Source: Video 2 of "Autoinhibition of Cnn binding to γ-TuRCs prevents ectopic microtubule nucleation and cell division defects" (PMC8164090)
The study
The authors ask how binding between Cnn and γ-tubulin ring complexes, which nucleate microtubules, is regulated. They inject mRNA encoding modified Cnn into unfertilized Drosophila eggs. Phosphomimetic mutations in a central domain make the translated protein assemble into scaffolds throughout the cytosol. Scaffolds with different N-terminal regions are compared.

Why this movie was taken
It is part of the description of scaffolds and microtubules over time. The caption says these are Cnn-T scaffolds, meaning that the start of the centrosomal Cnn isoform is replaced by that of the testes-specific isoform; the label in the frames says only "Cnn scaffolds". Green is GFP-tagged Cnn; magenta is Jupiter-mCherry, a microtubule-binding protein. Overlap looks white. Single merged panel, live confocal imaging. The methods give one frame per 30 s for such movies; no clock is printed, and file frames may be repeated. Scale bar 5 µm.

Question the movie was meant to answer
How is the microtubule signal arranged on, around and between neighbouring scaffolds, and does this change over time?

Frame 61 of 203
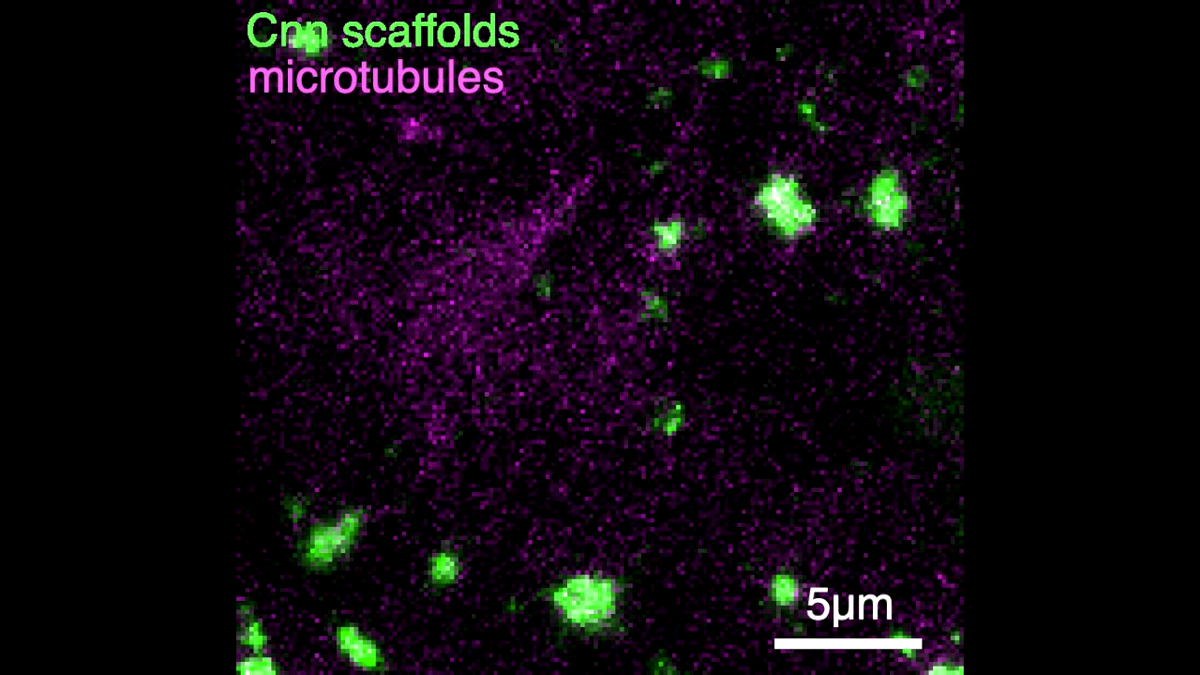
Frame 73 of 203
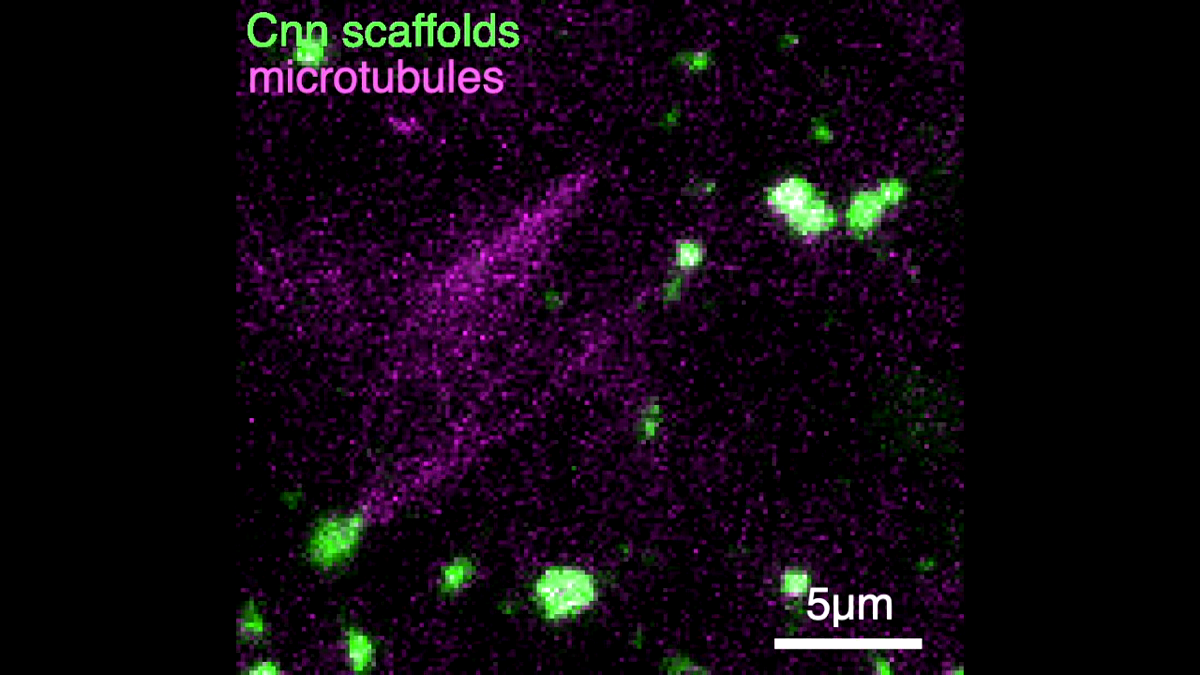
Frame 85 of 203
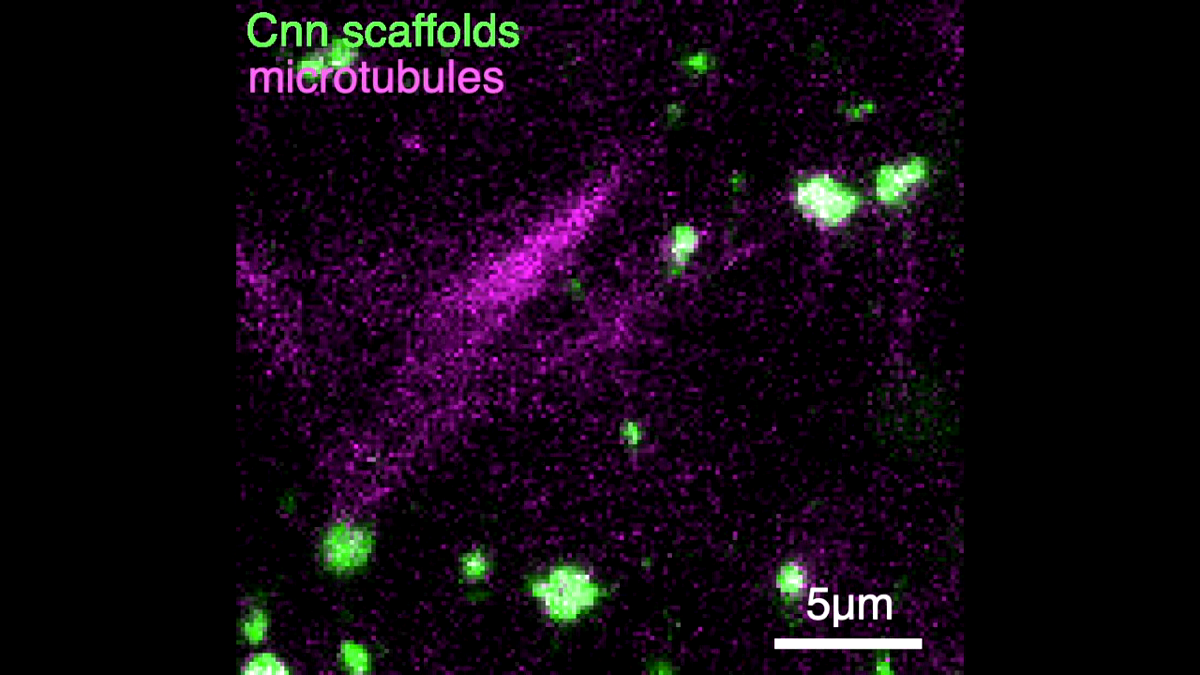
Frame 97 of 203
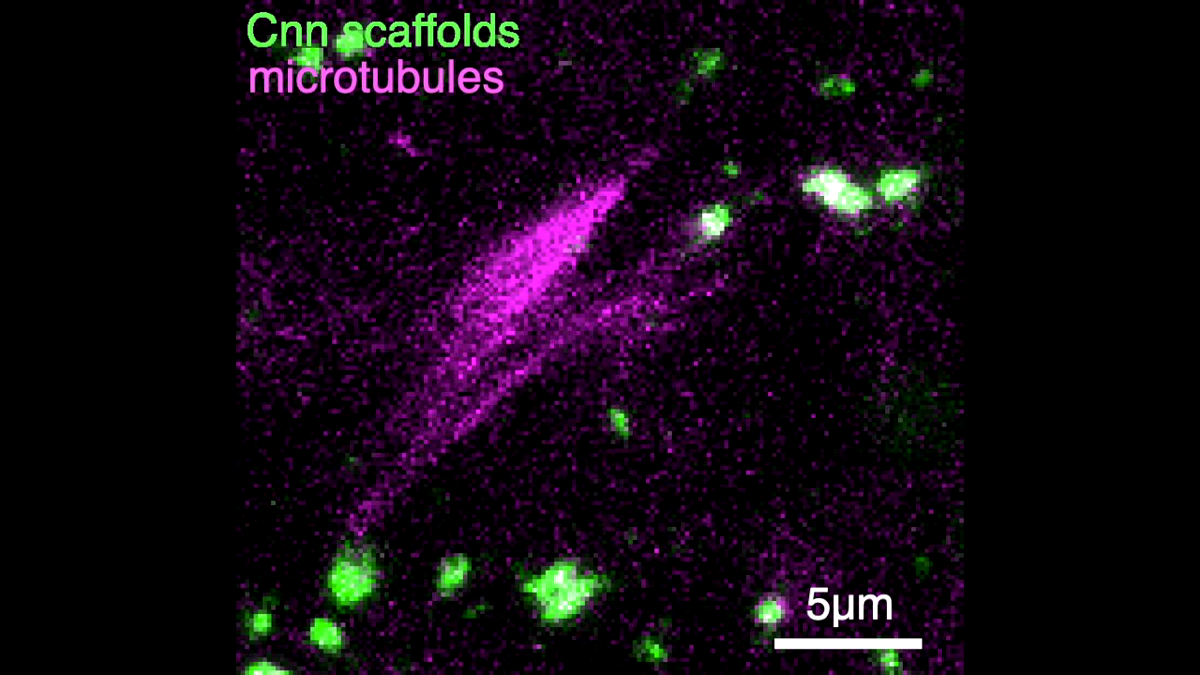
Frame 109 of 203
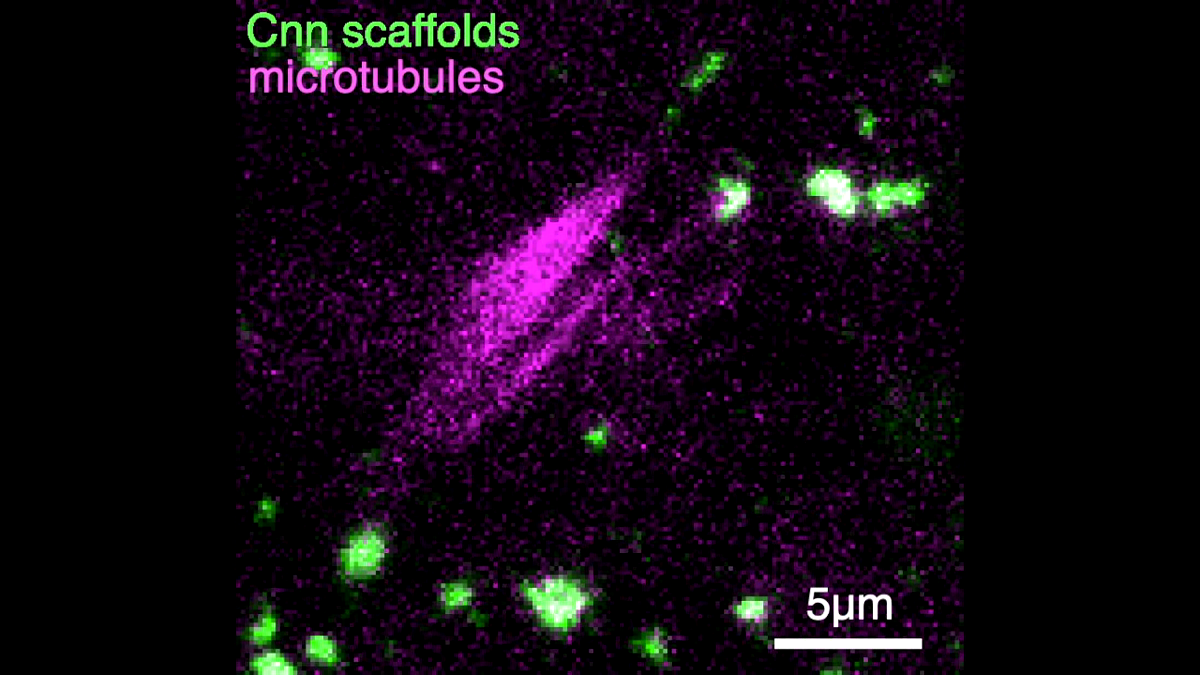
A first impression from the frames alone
The densest part of the microtubule array forms with no visible Cnn, and the scaffold nearest its lower tip stays Jupiter-poor. Seen: the fan and main bundle appear inside a Jupiter cloud present from frame 1. They become the strongest Jupiter structure in the field by frames 97-109 with no Cnn enrichment. The brightest zone at frames 85-109 is nearer the upper end, which has no adjoining scaffold. The lower-left scaffold that the lower tip approaches carries little Jupiter throughout. Established: Augmin-dependent cytosolic asters are reported in fly embryos without functional Cnn (PMC3898610). Inference: scaffolds may focus or position microtubules amplified in the cytosol instead of nucleating most of them. An anchor above or below focus is the main alternative.

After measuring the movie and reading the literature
Microtubule bundle brightens between Cnn scaffolds, origin unknown
In one movie of a fly egg with artificial Cnn clumps, a brief spindle-shaped microtubule bundle brightens between clumps before its lower end reaches one, but small Cnn specks lie close by and the movie cannot show where the microtubules were made.

The decisive tests are missing. Nothing here marks microtubule polarity, gamma-tubulin or depth, and no Augmin block or non-binding scaffold was filmed. The movie can show where a bundle is bright, not where its microtubules were made.

What is seen, in 1 of 1 bundle: a Jupiter cloud lies between Cnn-T scaffolds from the start. Between frames 49 and 61, one real image, it sharpens into a spindle shape whose half-maximum ends are 2.0 and 3.4 um from the nearest Cnn. A weak strand reaches the lower-left scaffold an image later. Jupiter in the open area roughly triples by frames 97-109 and then falls back. The lower-left scaffold carries less Jupiter per Cnn than two large neighbours. So the first reader's description is largely right.

Several measurements go against it. A small Cnn speck lies beside the bundle and inside it at frames 97 and 121. At frames 61-85 the bundle's edge is within 0.3-0.9 um of Cnn, and 69-74% of random placements would be as close or closer. The densest part is the middle of the bundle, not its upper end, and the upper tip later nears small Cnn objects. The lower-left scaffold was richer in Jupiter at the start.

Video 3 gives a mixed repeat. At frame 85 all 7 bright regions are more than 1 um from large scaffolds, but only 3 of 7 are that far from any Cnn, and the brightest touches a small Cnn object. One lens stays 2.3-5.3 um clear for frames 121-193, though right-hand regions were closer earlier. The central cluster gains Jupiter as the array gathers, and the caption says the array is 'subsequently organized'.

I put assembly in the cytosol followed by capture at about 45%, with nucleation at scaffolds or small specks at about 40%. The paper's Figs 1 and 2 show Cnn-T scaffolds loaded with gamma-tubulin complexes, and Fig. 3 E,F shows scaffold-capped bundles with bright middles. In the review history the authors favour nucleation at scaffolds over attachment afterwards. If microtubules do arise in the cytosol, soluble Cnn-T is a nearer candidate than Augmin: Cnn-T-N produced them in 9 of 12 eggs against 0 of 27 controls.

The nearest independent result is cytosolic Augmin-dependent asters after Cnn disruption (PMC3898610). What is left as new is a measured onset in one bundle and mixed counts in a second movie: modest, and not evidence for a mechanism.

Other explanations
1. Nucleation at scaffolds or small Cnn specks, with overlap making the middle densest (about 40%). For: 4 of 7 Video 3 regions at f85 lie within 1 um of Cnn, including the brightest; the speck in Video 2; lenses with scaffolds at the ends in Fig. 3 E,F; Cnn-T scaffolds recruit gamma-tubulin and Grip75 in proportion to Cnn (Figs 1 G, 2 D); the authors argue for it in the review history. Against: Video 2 ends at onset and the isolated Video 3 lens.
2. Cnn anchor above or below focus (about 15%, counted within either reading as well as alone). For: single plane; the speck's visibility changes. Against: no green haze seen at the lenses. Not excluded.
3. Unseen chromatin seeding the bundle (under 5%). No DNA marker; many regions in Video 3 make it unlikely.
4. Bleaching, focus or display artefact as the cause of the rise and fall: unlikely, since Cnn is steady while Jupiter falls and recovers; display saturation does flatten the peak.
The Jupiter-poor LL scaffold does not decide between these: red in it includes display bleed from green, Jupiter is not a nucleation marker, and the paper itself scores about half of 36 Cnn-T eggs as overlay only or no asters (Fig. 3 D).

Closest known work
Nearest: PMC8164090 (opened): the same movies; it shows the structures and discusses scaffold nucleation versus later attachment (review history). Left as new: only the measured timing and distance in 1 bundle, and the Video 3 region counts.
PMC3898610 (opened): cytosolic Augmin-dependent asters coalescing into spindles after Cnn or DSpd-2 disruption. Same: arrays away from Cnn. Differs: cycling embryos with chromosomes and Cnn disrupted; here Cnn-T is added to unfertilized eggs.
PMC6168254 (opened): ectopic cytoplasmic spindles in fly oocytes from Subito lacking its N-terminal region, dependent on Grip71. Differs: oocytes, a kinesin.
PMC10497398 (opened in passages): same group, gamma-tubulin recruitment by Cnn and Spd-2; no such bundles in the passages read.
PMC9910410 (opened in passages): free asters and anastral spindles in parthenogenetic eggs, with chromosomes.
PMC12273628 (abstract only): CDK5RAP2 scaffolds make and cluster asters in vitro.

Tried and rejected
Diffuse Cnn in the bundle: rejected as display colour. Complete absence of Cnn from the bundle: rejected. Bundle unusually far from Cnn at onset: not supported; 69-74% of random placements at f61-85 come as close or closer. All Video 3 regions starting away from Cnn: rejected, 3 of 7 at f85. Bleaching or focus: unlikely. Tracking of the 'central' scaffold switched objects and the f25 upper-right point was mis-assigned; neither is used. My first version relied on the isolated Video 3 lens and said the review history did not discuss origin; the counts and a check corrected both.

